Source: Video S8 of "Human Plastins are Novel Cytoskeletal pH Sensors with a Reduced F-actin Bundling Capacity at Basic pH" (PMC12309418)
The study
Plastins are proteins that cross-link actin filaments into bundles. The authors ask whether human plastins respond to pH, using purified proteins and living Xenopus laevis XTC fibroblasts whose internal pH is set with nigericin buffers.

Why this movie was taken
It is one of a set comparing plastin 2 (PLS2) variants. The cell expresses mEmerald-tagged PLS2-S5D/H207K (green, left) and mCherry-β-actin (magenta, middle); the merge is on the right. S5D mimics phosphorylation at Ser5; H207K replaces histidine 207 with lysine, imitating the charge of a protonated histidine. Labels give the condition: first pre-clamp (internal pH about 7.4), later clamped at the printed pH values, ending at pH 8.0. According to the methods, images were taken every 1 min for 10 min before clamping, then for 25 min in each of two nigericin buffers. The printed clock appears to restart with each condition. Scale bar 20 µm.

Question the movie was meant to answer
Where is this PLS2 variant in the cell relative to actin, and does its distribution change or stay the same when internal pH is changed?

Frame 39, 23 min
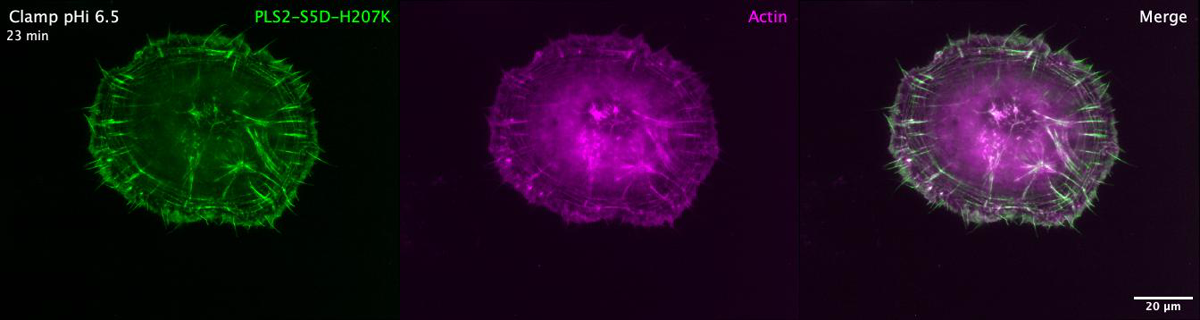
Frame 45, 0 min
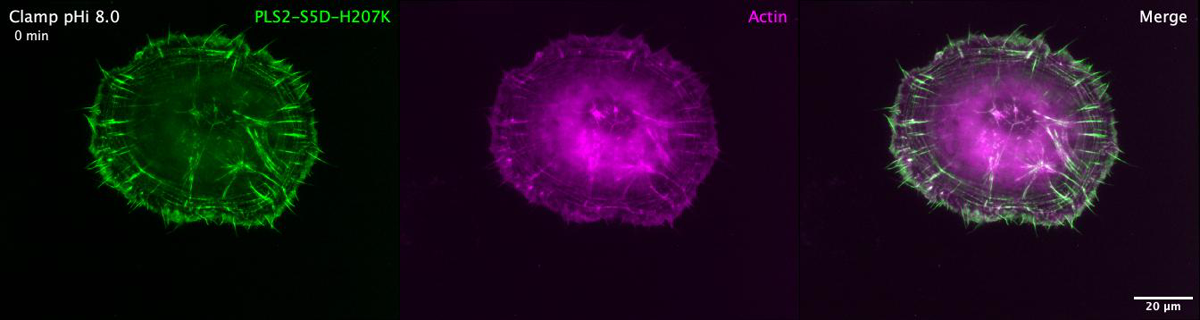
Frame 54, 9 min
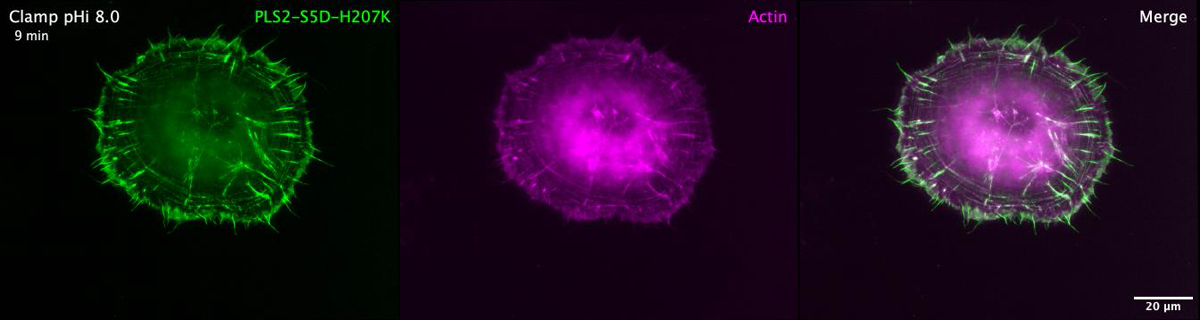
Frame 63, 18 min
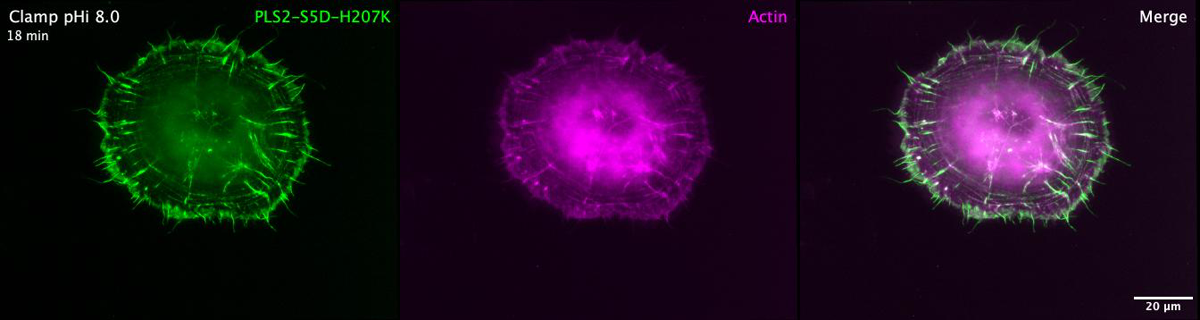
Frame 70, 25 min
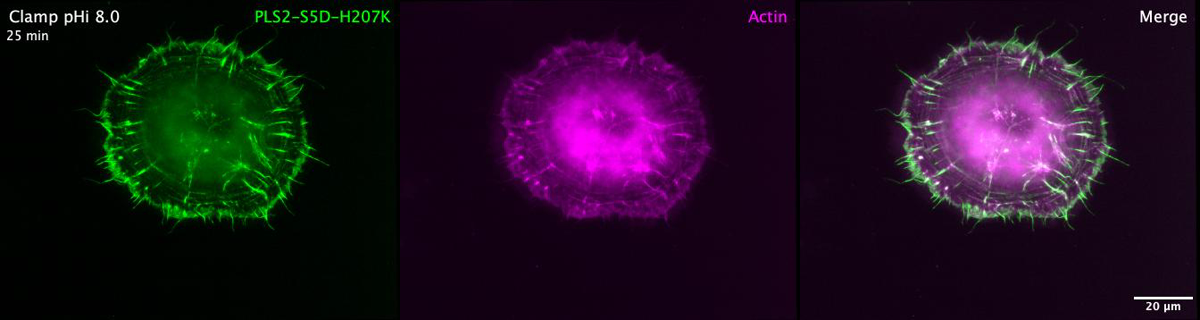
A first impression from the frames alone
PLS2-S5D/H207K stays on peripheral bundles throughout 25 min at pH 8.0. Seen: spikes, radial bundles and the node remain PLS2-rich from the first to the last pH 8.0 image, while the whole network moves inward. My tracked notes put the loss of PLS2 contrast at only about a tenth. The matching S5D recording loses more than half. Inference: a fixed positive charge at residue 207 keeps the first actin-binding region in its protonated-like, bundle-holding state. Stable enrichment does not show slow exchange, and this is one cell per variant.

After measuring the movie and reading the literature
PH-resistant plastin mutant stays on actin bundles
In one cell held at alkaline pH for 25 minutes, a plastin 2 mutant (S5D/H207K) stayed on the outer actin bundles, whereas the control protein in another cell partly left them; the source paper already reports this and explains it by a different mechanism from the one the first reader proposed.

What this movie cannot test comes first: internal pH in this cell, PLS2 exchange, and the molecular cause. It is also one cell per variant.

Plastin 2 ties actin filaments into bundles. When internal pH is raised, the ordinary and S5D forms partly leave them. The question was whether S5D/H207K stays.

At the edge of this one cell, it does. From the first to the last pH 8.0 image, 30 of 32 tracked peripheral spots kept at least 0.8 of their PLS2 contrast and 1 of 32 lost more than half; the median was 1.04, as for actin. Counting all failed tracks as losses still leaves 34 of 40. Bundle against immediate neighbour gives 0.91, matching the reader's 'about a tenth'. From the last pH 6.5 image, 36 of 40 spots kept contrast, against 8 of 40 in the S5D cell and 6 of 40 in WT, where actin held at 0.95 and 1.10.

Several measurements cut the other way. Twelve interior fibres lost PLS2 contrast to 0.35, though actin fell equally. The centre brightened about 44%, and from frame 45 the periphery/centre ratio fell even after normalising to actin, so some central release is not excluded. The weakly bound H207Y also kept its low contrast by tracking (27 of 40), so stability alone is not proof of strong binding. The S5D loss of 'more than half' needs a pH 6.5 baseline; within pH 8.0 it is 22-34%. The node barely moves (1.5 px) while the edge moves 8.7 px inward.

The proposed mechanism failed its direct test in the paper. Isolated ABD1-H207K still binds actin less at pH 8, as WT does (Fig. 4D), so a positive charge at 207 does not hold ABD1 in its actin-gripping state. H207K instead speeds release of the inhibitory contact between the two actin-binding domains 4-12 fold. Applying that to this cell is inference, but it is the best-supported account.

The observation is published. The text cites this video for H207K decorating actin at every pH; Figure S5F plots the retained peaks; Figure S4D shows further cells; Figure 5B shows unchanged overlap in 30 and 31 fixed cells. Figure 6 adds only a general model. WT L-plastin exchanges within seconds elsewhere, so stable enrichment says nothing about slow exchange.

Only the contraction, 1 of 1 H207K cells against none so large in 3 others, is left, and it is a lead at most. The finding is real, ordinary and already explained.

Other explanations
1. Fixed charge keeps ABD1 in a protonated-like, actin-holding state (the reader's idea). For: H207K was designed as that mimic. Against: the direct test failed; ABD1-H207K still loses actin binding at pH 8 (Fig. 4D). Under 5% as main cause.

2. The clamp failed, so pH never rose. For: no sensor in this cell; cannot be tested here. Against: the cell contracts and its centre brightens from frame 45; the protocol was calibrated in other cells (n=27 at pH 8.0, Fig. S4B); fixed H207K cells at pH 8.0 agree. About 4%.

3. This cell simply has sturdier bundles, and PLS2 follows actin. For: bundles differ between cells; only one cell per variant. Against: S5D and WT lose PLS2 while their actin contrast holds at 0.95 and 1.10; population data agree. About 5% as sole cause.

4. Inward contraction packs bundles and hides loss. For: median 8.7 px inward. Against: actin contrast on the same spots does not rise (1.02 tracked, 0.81 by optical flow). May contribute; about 10% as main cause.

5. Display scaling, splicing or selective tracking. For: blank frames 40-44; green contrast steps up 1.19-fold from 39 to 45; 8 of 40 tracks failed. Against: total green is 2.11e6 to 2.21e6 across the gap; frames 45-70 do not cross it; 34 of 40 keep contrast even if failures count as losses. About 3%.

6. Slow exchange (PLS2 frozen on bundles). Steady enrichment cannot separate this from fast exchange; untested for this variant.

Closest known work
PMC12309418 (opened, source paper) is the nearest: same movie, same conclusion, with many-cell data and the co-sedimentation the reader asked for. It differs on mechanism (weaker ABD1-ABD2 association rather than a pH-locked ABD1). What is left as new here is only the tracked numbers and the contraction of one cell.

PMC7244493 (opened, passages): calcium-insensitive plastin 3 mutants sit constitutively on focal adhesions and stress fibres. Same kind of result; differs in isoform and signal (calcium, not pH).

PMC2821400 (opened, passages): WT L-plastin exchanges quickly at focal adhesions (89% recovery in 20 s); not H207K and not across pH in the passages read.

PMC5286426 (opened, pH passages only): calcium switch helix of L-plastin; no pH localisation test found there.

PMC13589076 (abstract only): LCP1 gain-of-function mutants that hyper-bundle actin; no pH test in the abstract.

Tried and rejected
An integer-pixel frame-to-frame tracker reported zero motion because it cannot follow under half a pixel per frame; replaced by a sub-pixel tracker with a synthetic positive control. An intermediate version crashed at image borders.

Per-frame selection of the brightest peripheral pixels gave rising contrast but favours bright structures, so tracked structures carry the conclusion.

Does the falling periphery/centre ratio mean PLS2-specific release? From frame 45 the ratio normalised to actin falls (2.85 to 2.2), which speaks for some release. From frame 39 green and actin fall together (1.07 to 0.76; 0.47 to 0.34). Unresolved for the centre.

Survivorship in tracking: checked by counting all 40 seeds. Failed seeds include a larger share of losers (2 of 8) than kept ones (1 of 32), so the kept median is slightly favourable; the conclusion holds.

A rank test between variants failed on undefined values and would treat dependent spots as independent; dropped.

Literature searches for pH-resistant plastins returned only the source paper for plastins and pH.

